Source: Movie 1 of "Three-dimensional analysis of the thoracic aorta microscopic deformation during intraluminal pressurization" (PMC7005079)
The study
The authors cut out thoracic aortas from 8-week-old Slc:ddY mice, stretch them to their in vivo length, pressurize them from inside, and measure 3D strain in the wall at the scale of a cell.

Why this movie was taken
It shows typical images of the wall at successive pressures. Red is elastin autofluorescence and green is second-harmonic light from collagen, both by two-photon microscopy with a 60x objective. Before the series, spots were photo-bleached in each elastic lamina at 15 mmHg, at the corners of a 100 x 100 µm square, as position markers. Both panels are resliced from image stacks (2 µm steps) of the ventral side: top, radial-longitudinal plane; bottom, radial-circumferential plane. The bar at the top shows pressure, not time. There are five frames, apparently one each at 15, 40, 80, 120 and 160 mmHg, with a 1-2 min hold before imaging. Contrast was adjusted. The length of the white scale bars is not stated.

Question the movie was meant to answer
How do the elastic laminas and their markers move in each plane as the pressure changes?

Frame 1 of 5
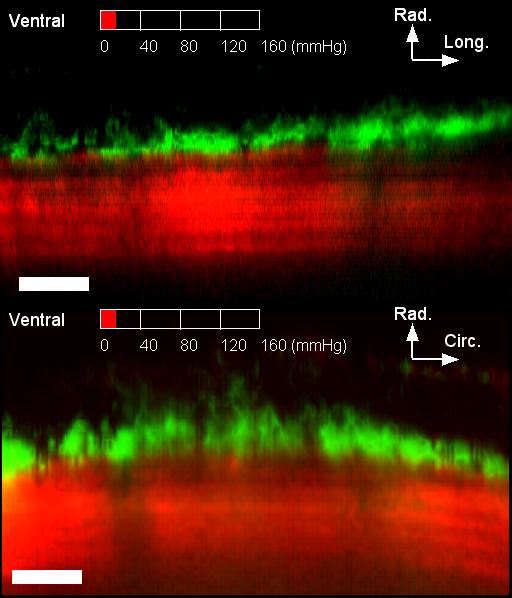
This is the wall of a mouse thoracic aorta, with the collagen-rich adventitia outermost and the media beneath it, facing the lumen. In the media, elastic laminas alternate with layers of smooth muscle cells, which are unlabelled here. In life, elastin stretches with each heartbeat and recoils to keep blood moving in diastole. Collagen is much stiffer, is slack at low pressure and, as known from other work, takes up load as the wall distends (PMC9126909). The experiment raises the pressure stepwise to ask how each lamina moves and whether strain is uniform through the wall.

At 15 mmHg, far below normal arterial pressure, the wall is lightly loaded. Second-harmonic signal shows adventitial collagen as a clumped, uneven layer with loose tufts projecting outward, consistent with slack, wavy bundles. Beneath it, elastin autofluorescence forms a thick band with faint layering. The layers run nearly straight along the vessel, as expected with the axial stretch already applied, and arch gently around the circumference. Individual laminas are poorly resolved, partly because resolution is coarse in depth. Two dark columns cross the elastin in each plane at almost equal spacing, as the corners of a bleached square should, so they are the position markers. Collagen clumps overhead may deepen their shade. The fading toward the lumen probably reflects light loss with depth.

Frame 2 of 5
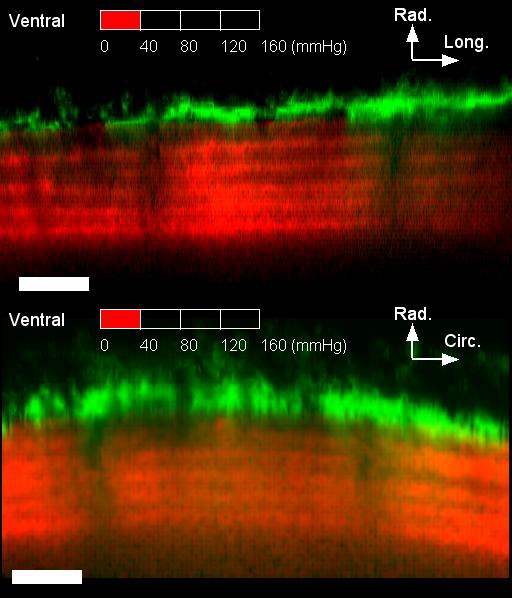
Raising the pressure to 40 mmHg widens the aorta and stretches its wall around the circumference. In the circumferential plane the two bleached marker columns move apart by roughly 10-15%, and collagen clumps above them spread similarly. Along the vessel the columns shift together by about 7 µm, taking the marked square as 100 µm, with almost no change in spacing, as expected with the length held fixed.

The elastic laminas now appear as distinct, nearly parallel layers, with darker gaps where smooth muscle should lie. Unloaded aortic laminas are wavy in other work (PMC9126909), so these have probably straightened, though better signal or contrast could contribute. Adventitial collagen is thinner and more compact along the vessel, with shorter outward tufts, but is still clumped around it, so many bundles are probably not yet taut. Radial thinning would be expected, but the blurred laminas at 15 mmHg and the indistinct luminal edge prevent a reliable measurement.

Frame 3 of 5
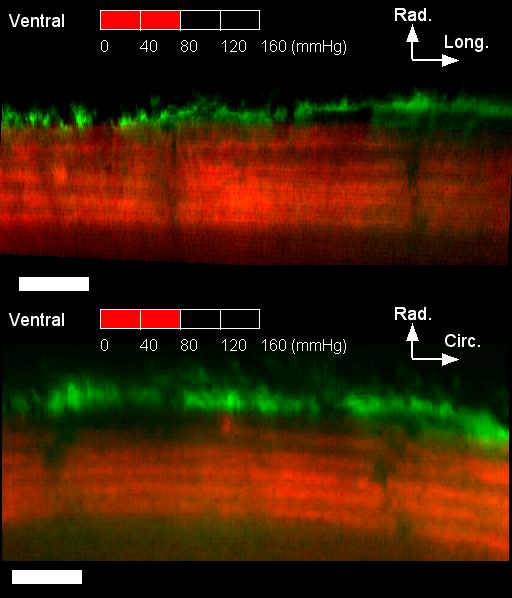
Between 40 and 80 mmHg, near the lower end of normal arterial pressure, the aorta distends further, with stretch directed almost entirely around the circumference. The marker columns there separate by roughly another 20-25%, while along the vessel they shift together with their spacing nearly unchanged, as the fixed length requires. The elastic laminas draw together by roughly 10% as the wall widens. Constant volume at fixed length would predict nearer 18%, so the thinning fits in direction, but its size is only roughly measured or some fluid may have moved.

The circumferential marker columns, nearly straight at 40 mmHg, now step sideways with depth. Both step the same way, by about 5-8 µm, from the outermost laminas to the middle of the media, and the clearer column then bends back by about 10 µm toward the lumen. Neighbouring laminas have therefore probably displaced unequally, with shear reversing through the wall. Along the vessel the columns stay almost straight. Uneven tethering or muscle-layer compliance could cause this, but because both columns shift alike at each depth, the whole vessel moving during stack acquisition could too. Adventitial collagen forms a thinner, patchier band around the circumference, consistent with bundles spreading and partly straightening.

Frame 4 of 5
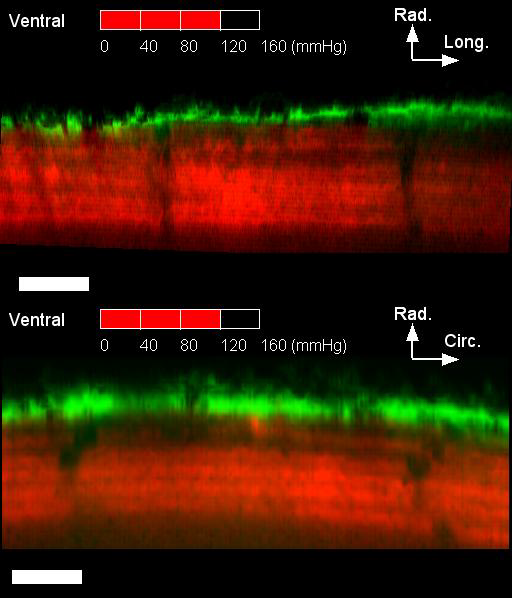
Between 80 and 120 mmHg the aorta stiffens: the same 40 mmHg step that spread the circumferential markers by 20-25% now spreads them by only about 5%. Their spacing along the vessel stays almost fixed. Adventitial collagen is probably starting to share the load. It forms a more continuous line along the vessel and a brighter, less broken band around it, though in neither plane is it measurably thinner. Taut, aligned fibrils can give stronger second-harmonic signal, but the adjusted contrast means brightness alone cannot prove recruitment. Already straightened elastic laminas and collagen within the media could also contribute. In other aortas, diameter likewise rises steadily from 40 to 80 mmHg and little above 100, which is attributed to straightened collagen (PMC9126909).

The laminas stay closely stacked, with little further thinning measurable. In the outer media both circumferential columns still step sideways in the same direction as at 80 mmHg, and the step is somewhat larger on one of them. The clearer column again bends back nearer the lumen. Because the pattern recurs at a second pressure, real interlaminar shear is now likelier than chance movement during acquisition, though a repeatable drift of the vessel could mimic it.

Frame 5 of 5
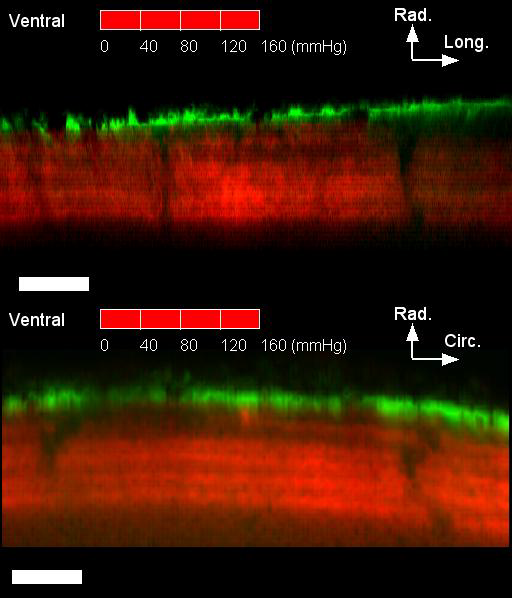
At 160 mmHg, above normal arterial pressure, the aorta is near its distension limit. Another 40 mmHg separates the circumferential markers by only about 4%, while their spacing along the vessel is unchanged. A small bright spot at the media's outer edge keeps almost the same fractional position between the markers. That is compatible with stretch being shared evenly around this stretch of wall, although a 4% change is too small to test it well. The laminas remain closely stacked, with no measurable further thinning.

Stiff, straightened collagen probably carries much of the added load. The adventitial band is thinner and flatter around the circumference, as if bundles were being pulled taut and pressed together. It is also dimmer and more broken although the load has risen, so its brightness does not track load. The stiffening itself is the better evidence.

The outer-media markers still step sideways as before, and the clearer column still bends back nearer the lumen, by about as much or slightly more. This supports real interlaminar shear, most of it set up before the wall stiffened. Muscle cells between these laminas would probably be sheared too, but they are not imaged.

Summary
The aortic wall pairs stretchy elastic laminas with stiffer adventitial collagen, so it gives easily at low pressure and resists at high pressure. The frames show pressure steps with no clock, so I date events by pressure.

At 15 mmHg the adventitial collagen was tufted and uneven, and laminas were poorly resolved. By 40 mmHg the laminas were clearer and the circumferential markers had separated by 10-15%. From 40 to 80 mmHg they separated another 20-25%, the laminas drew together by roughly 10%, and the marker columns became bent through the depth of the media. From 80 to 120 and 120 to 160 mmHg they gained only about 5% and 4%. Total circumferential stretch was roughly 50%, against a few percent at most along the vessel.

Adventitial collagen became flatter and more compact, mostly by 80 mmHg, consistent with bundles tightening, but its fluctuating brightness does not show when they took up load. Straightened elastin and medial collagen may also stiffen the wall. Muscle cells were not imaged.

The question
The movie answers this partly. In the radial-longitudinal plane, markers mostly shift together at nearly constant spacing and their columns stay almost straight (frames 1-5). In the radial-circumferential plane they separate strongly to 80 mmHg (frames 1-3), then little (frames 4-5). From 80 mmHg both columns step the same way from the outer to the middle media, and the clearer one bends back nearer the lumen (frames 3-5), suggesting that laminas slide relative to one another. Laminas draw together between frames 2 and 3, with little measurable change afterwards. Strain in each lamina and radial strain are only roughly available, because deep markers are faint and the luminal edge is indistinct. Absolute outward movement is also unreliable, since the stack may have been repositioned between pressures.

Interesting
1. The outer-media marker steps, about 5-10 µm, keep their direction from 80 to 160 mmHg, while the clearer column bends back by about 10 µm or slightly more deeper in the media. Shear may therefore reverse between layers, perhaps through oblique muscle attachments. Because both columns step alike in the outer media, repeatable vessel drift during scanning is the main rival. Confident of the steps and of the bend in one column, less of their cause. Test: scan each stack in both depth directions, during loading and unloading, with labelled nuclei.

2. The bright spot at the outer media drifts relative to mid-media markers, mainly between 40 and 80 mmHg, then holds position. It stays closer to constant against the outermost markers, so it may ride with the outer layer. That agrees with shear, but vessel movement during scanning would produce it too. Low confidence. Test: bleach a finer grid at several depths.

3. Stiffening appears after 80 mmHg, yet adventitial collagen remains ragged in places along the vessel at 160 mmHg. Some bundles may stay slack in reserve while other elements bear load. In the mouse media, some collagen in elastic laminas also stays wavy at high pressure (PMC9126909). Moderately sure of the raggedness, unsure of its meaning. Test: measure bundle waviness at fixed settings, then repeat after collagenase or elastase.

